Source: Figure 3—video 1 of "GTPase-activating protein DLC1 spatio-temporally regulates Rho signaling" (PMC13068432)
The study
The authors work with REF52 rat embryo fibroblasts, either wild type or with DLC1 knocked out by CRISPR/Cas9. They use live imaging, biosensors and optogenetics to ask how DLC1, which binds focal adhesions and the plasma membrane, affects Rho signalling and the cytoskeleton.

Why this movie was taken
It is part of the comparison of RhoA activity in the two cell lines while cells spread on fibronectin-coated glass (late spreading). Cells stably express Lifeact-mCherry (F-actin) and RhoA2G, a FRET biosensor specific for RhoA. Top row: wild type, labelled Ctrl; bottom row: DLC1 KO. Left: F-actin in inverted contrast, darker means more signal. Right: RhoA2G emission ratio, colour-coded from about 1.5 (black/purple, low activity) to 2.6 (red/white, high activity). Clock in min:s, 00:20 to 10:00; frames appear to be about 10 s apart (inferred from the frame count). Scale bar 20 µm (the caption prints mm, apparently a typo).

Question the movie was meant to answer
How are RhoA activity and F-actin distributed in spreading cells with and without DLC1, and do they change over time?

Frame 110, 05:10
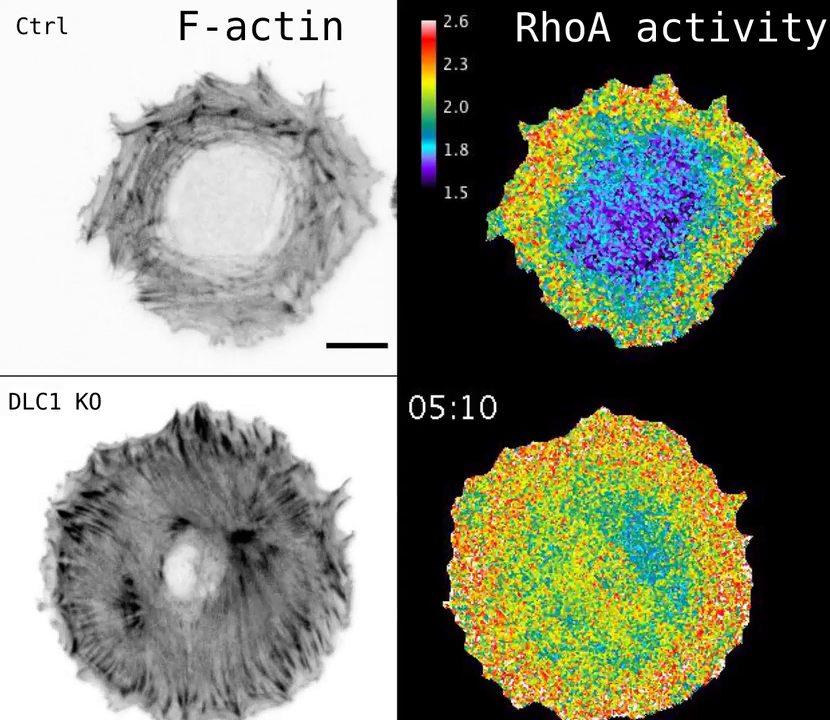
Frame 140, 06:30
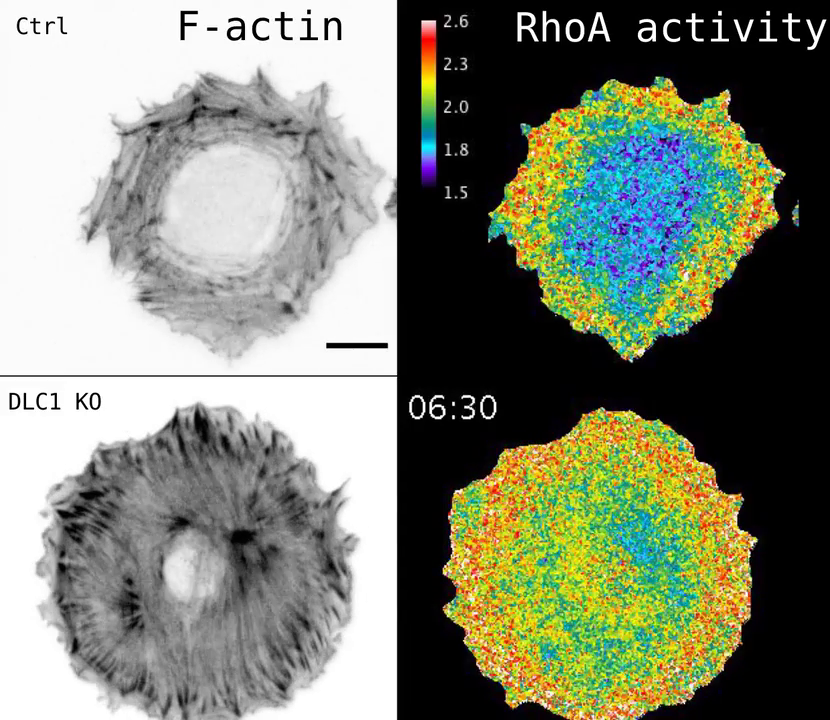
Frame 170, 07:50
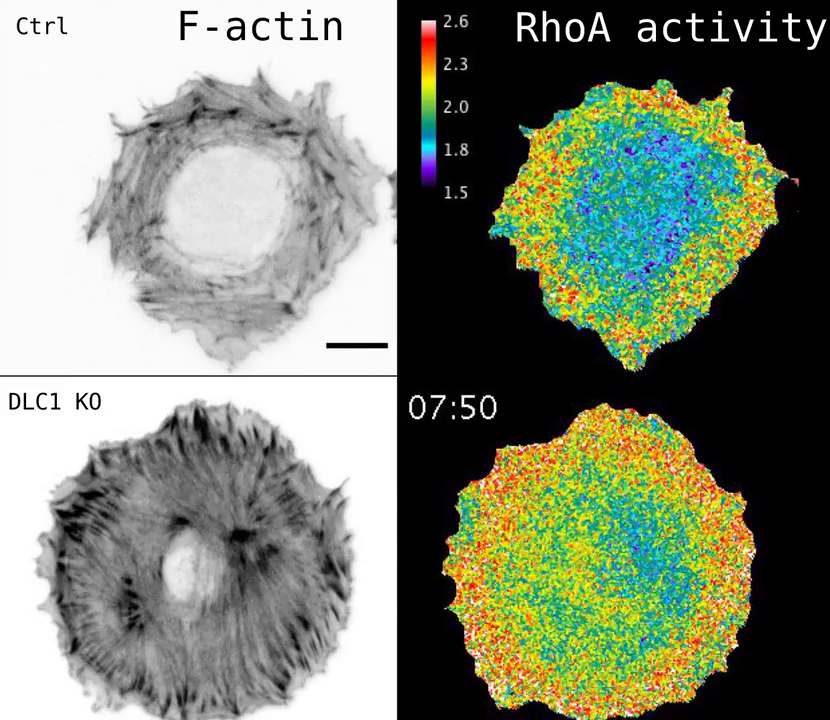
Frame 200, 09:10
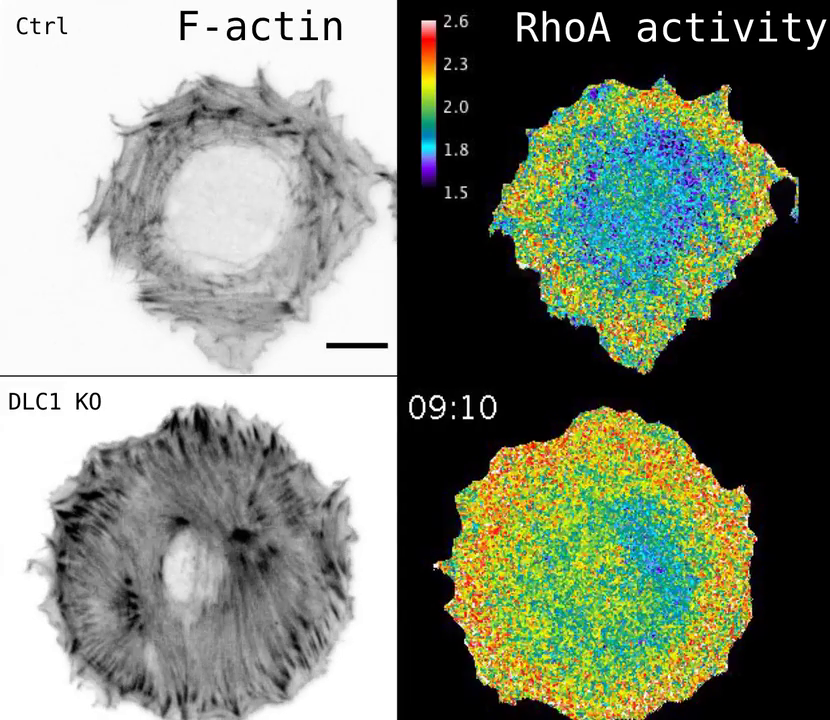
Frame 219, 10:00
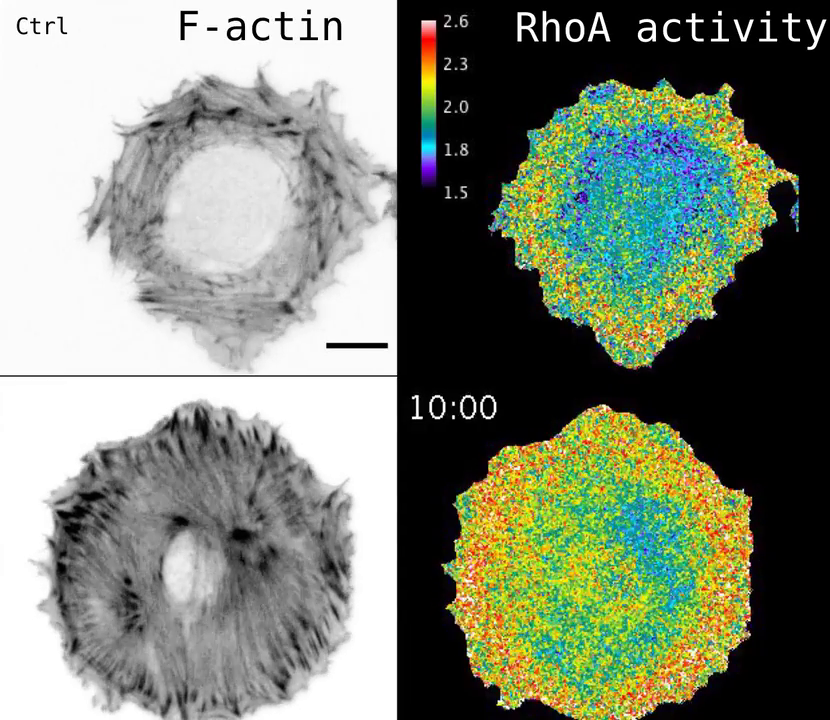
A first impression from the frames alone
Central RhoA activity rises and stays up while the centre gains no actin and its clearing enlarges. The control centre holds near 1.7-1.75 until 06:20, reaches about 1.85 by 07:30 and, apart from a dip near 08:20, stays there to the end. The rim does not rise, so the rim-to-centre difference roughly halves. More active RhoA should favour formin and ROCK-myosin bundling, yet no bundles fill the centre and the actin-poor area grows by about a fifth. RhoA there may be on dorsal or internal membrane away from ventral actin, or it may raise arc contractility without local assembly. The knockout interior shows no matching rise, which argues against a drift common to both recordings, but if the cells were recorded separately, bleaching, bleed-through or focus could still affect the control alone.

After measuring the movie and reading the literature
One fibroblast's central RhoA signal steps up
In the one normal fibroblast shown, the RhoA sensor ratio over the thick, actin-poor middle stepped up within about 50 seconds and stayed up without new actin there, but image noise and sharpness changed slightly at about the same time, so it may be optical, not signalling.

The tests that would show RhoA activation cannot be run here: there are no separate donor and FRET channels, no dead sensor, no z-stack and only one control cell. What follows is about one wild-type and one knockout cell.

A spreading REF52 fibroblast shows high RhoA activity in its contractile lamella around a low centre. In 1 of 1 wild-type cell the low centre changes. It sits near 1.74 for more than five minutes, climbs from 1.72 to 1.86 between 06:20 and 07:10, and ends at 1.89. The change is over three times any comparable earlier one and confined largely to the actin-poor interior: +0.110, against +0.025 in the arcs and +0.015 at the rim. Five of 20 blocks of the cell step above +0.08, all central; 0 of 32 knockout blocks do. So the observation is real in the pixels, and is a switch, not a slow rise.

The proposed paradox, active RhoA without bundles, is weak. The clearing grows at about the same speed before and after, so its growth is not a response. The sensor is brightest in the same thick central zone, so the ratio there mainly reports cytoplasm, internal membrane, nucleus or dorsal surface (inference), none of which must build ventral actin.

Evidence against signalling came from a closer regional test. Shortly after onset, in the rising zone only, neighbouring pixels become more correlated and relative noise falls, as about 8-13% more light would give. Fine actin detail in the upper lamella of the same cell drops about 6%, and the knockout shows no such loss. That points to a small focus, processing or thickness change. In the other direction, noise had barely moved while the ratio was already rising, the lower lamella did not blur, and the ratio stayed high afterwards. The recording also holds a separate instrumental switch at 08:00, which explains the late rim decline but comes about 100 s too late to cause the step.

I put an optical or processing change at 42%, real RhoA redistribution or activation at 35%, and nuclear or cytoplasmic rearrangement at 20%. The ratio step is seen; its cause is untested.

The paper plots the event without discussing it: the inner part of the Figure 3A control kymograph turns green two thirds of the way down, while the text speaks of a constant peripheral band and global elevation in knockouts. The nearest other paper describes remodelling of active RhoA zones in late spreading of epithelial cells. Only the abrupt, sustained central timing would be new. Raw channels from the 114 control cells behind Figure 3B, where time-lapse exists, could test it.

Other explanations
(1) Real change in RhoA state in perinuclear cytoplasm, internal membrane or dorsal surface: about 35%. For: confined to the clearing, graded into the arcs, no rim rise, onset precedes the noise change, persists. Against: n=1, no raw channels, coincident sharpness and noise changes.
(2) Nuclear or cytoplasmic shape or organelle movement changing what is sampled: about 20%. For: the late map (higher oval beside a low crescent) resembles the KO layout; lowest-ratio zone moves from lower centre to upper right; more light in the centre would fit thickening. Against: about 950 um2 is larger than a typical nucleus.
(3) Gradual bleaching, bleed-through or background drift: about 3%. Expected gradual, or strongest at the dim rim; seen as a step in the bright centre. Not directly testable without channels.
(4) Colour-scale clipping: effectively excluded; almost no centre pixels lie at the 1.5 floor on the plateau.
(5) The 08:00 noise-state switch as cause: excluded by timing and cell-wide pattern.

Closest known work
PMC13068432 (source, opened): same cell; step visible in the Fig 3A kymograph, not discussed.
PMC8044225 (opened): nearest other paper. A GTP-RhoA location sensor in spreading epithelial cells shows a transient cortical zone remodelled in late spreading before actomyosin reorganises, with RhoA reporter in intracellular compartments. Same: active RhoA redistributes during spreading without matching local actin change. Differs: Caco-2, another sensor, not an abrupt sustained central FRET step.
What is left as new: only the abrupt, sustained timing over the centre in one fibroblast, and that part may be optical.
PMC4766498 (opened): same lab, REF52, broad lamellar RhoA gradient at steady state; no spontaneous central switch in the passages read.
PMC7710677 (opened): spontaneous Rho pulses in central attachment areas; pulsatile, U2OS.
PMC2603592 (opened): RhoA FRET in HeLa with EGF; no such step in the passages read.
PMC8418531 (opened): ratio artefacts are worst at thin edges; also discusses out-of-focus light in wide-field imaging.
PMC3044755 (not opened; title and abstract opening): a nuclear RhoA pool exists.

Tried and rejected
08:00 noise state as the cause: wrong time, cell-wide pattern. Splices: only repeated display frames and a blank tail. Lateral jump: frame-to-frame actin shift near the event at most about 0.15 px. Clearing growth triggered by the step: slope about the same before and after. Equal steps in KO blocks: none of 32. My earlier claim that brightness was flat across the step did not survive the regional test: noise and pixel correlation change in the rising zone from 07:00, so I withdrew it and lowered the biological reading. Fig 5 video 1 before the first light ROI was measured briefly but is another sensor and condition, so not used. Literature searches found no spontaneous sustained central RhoA step.

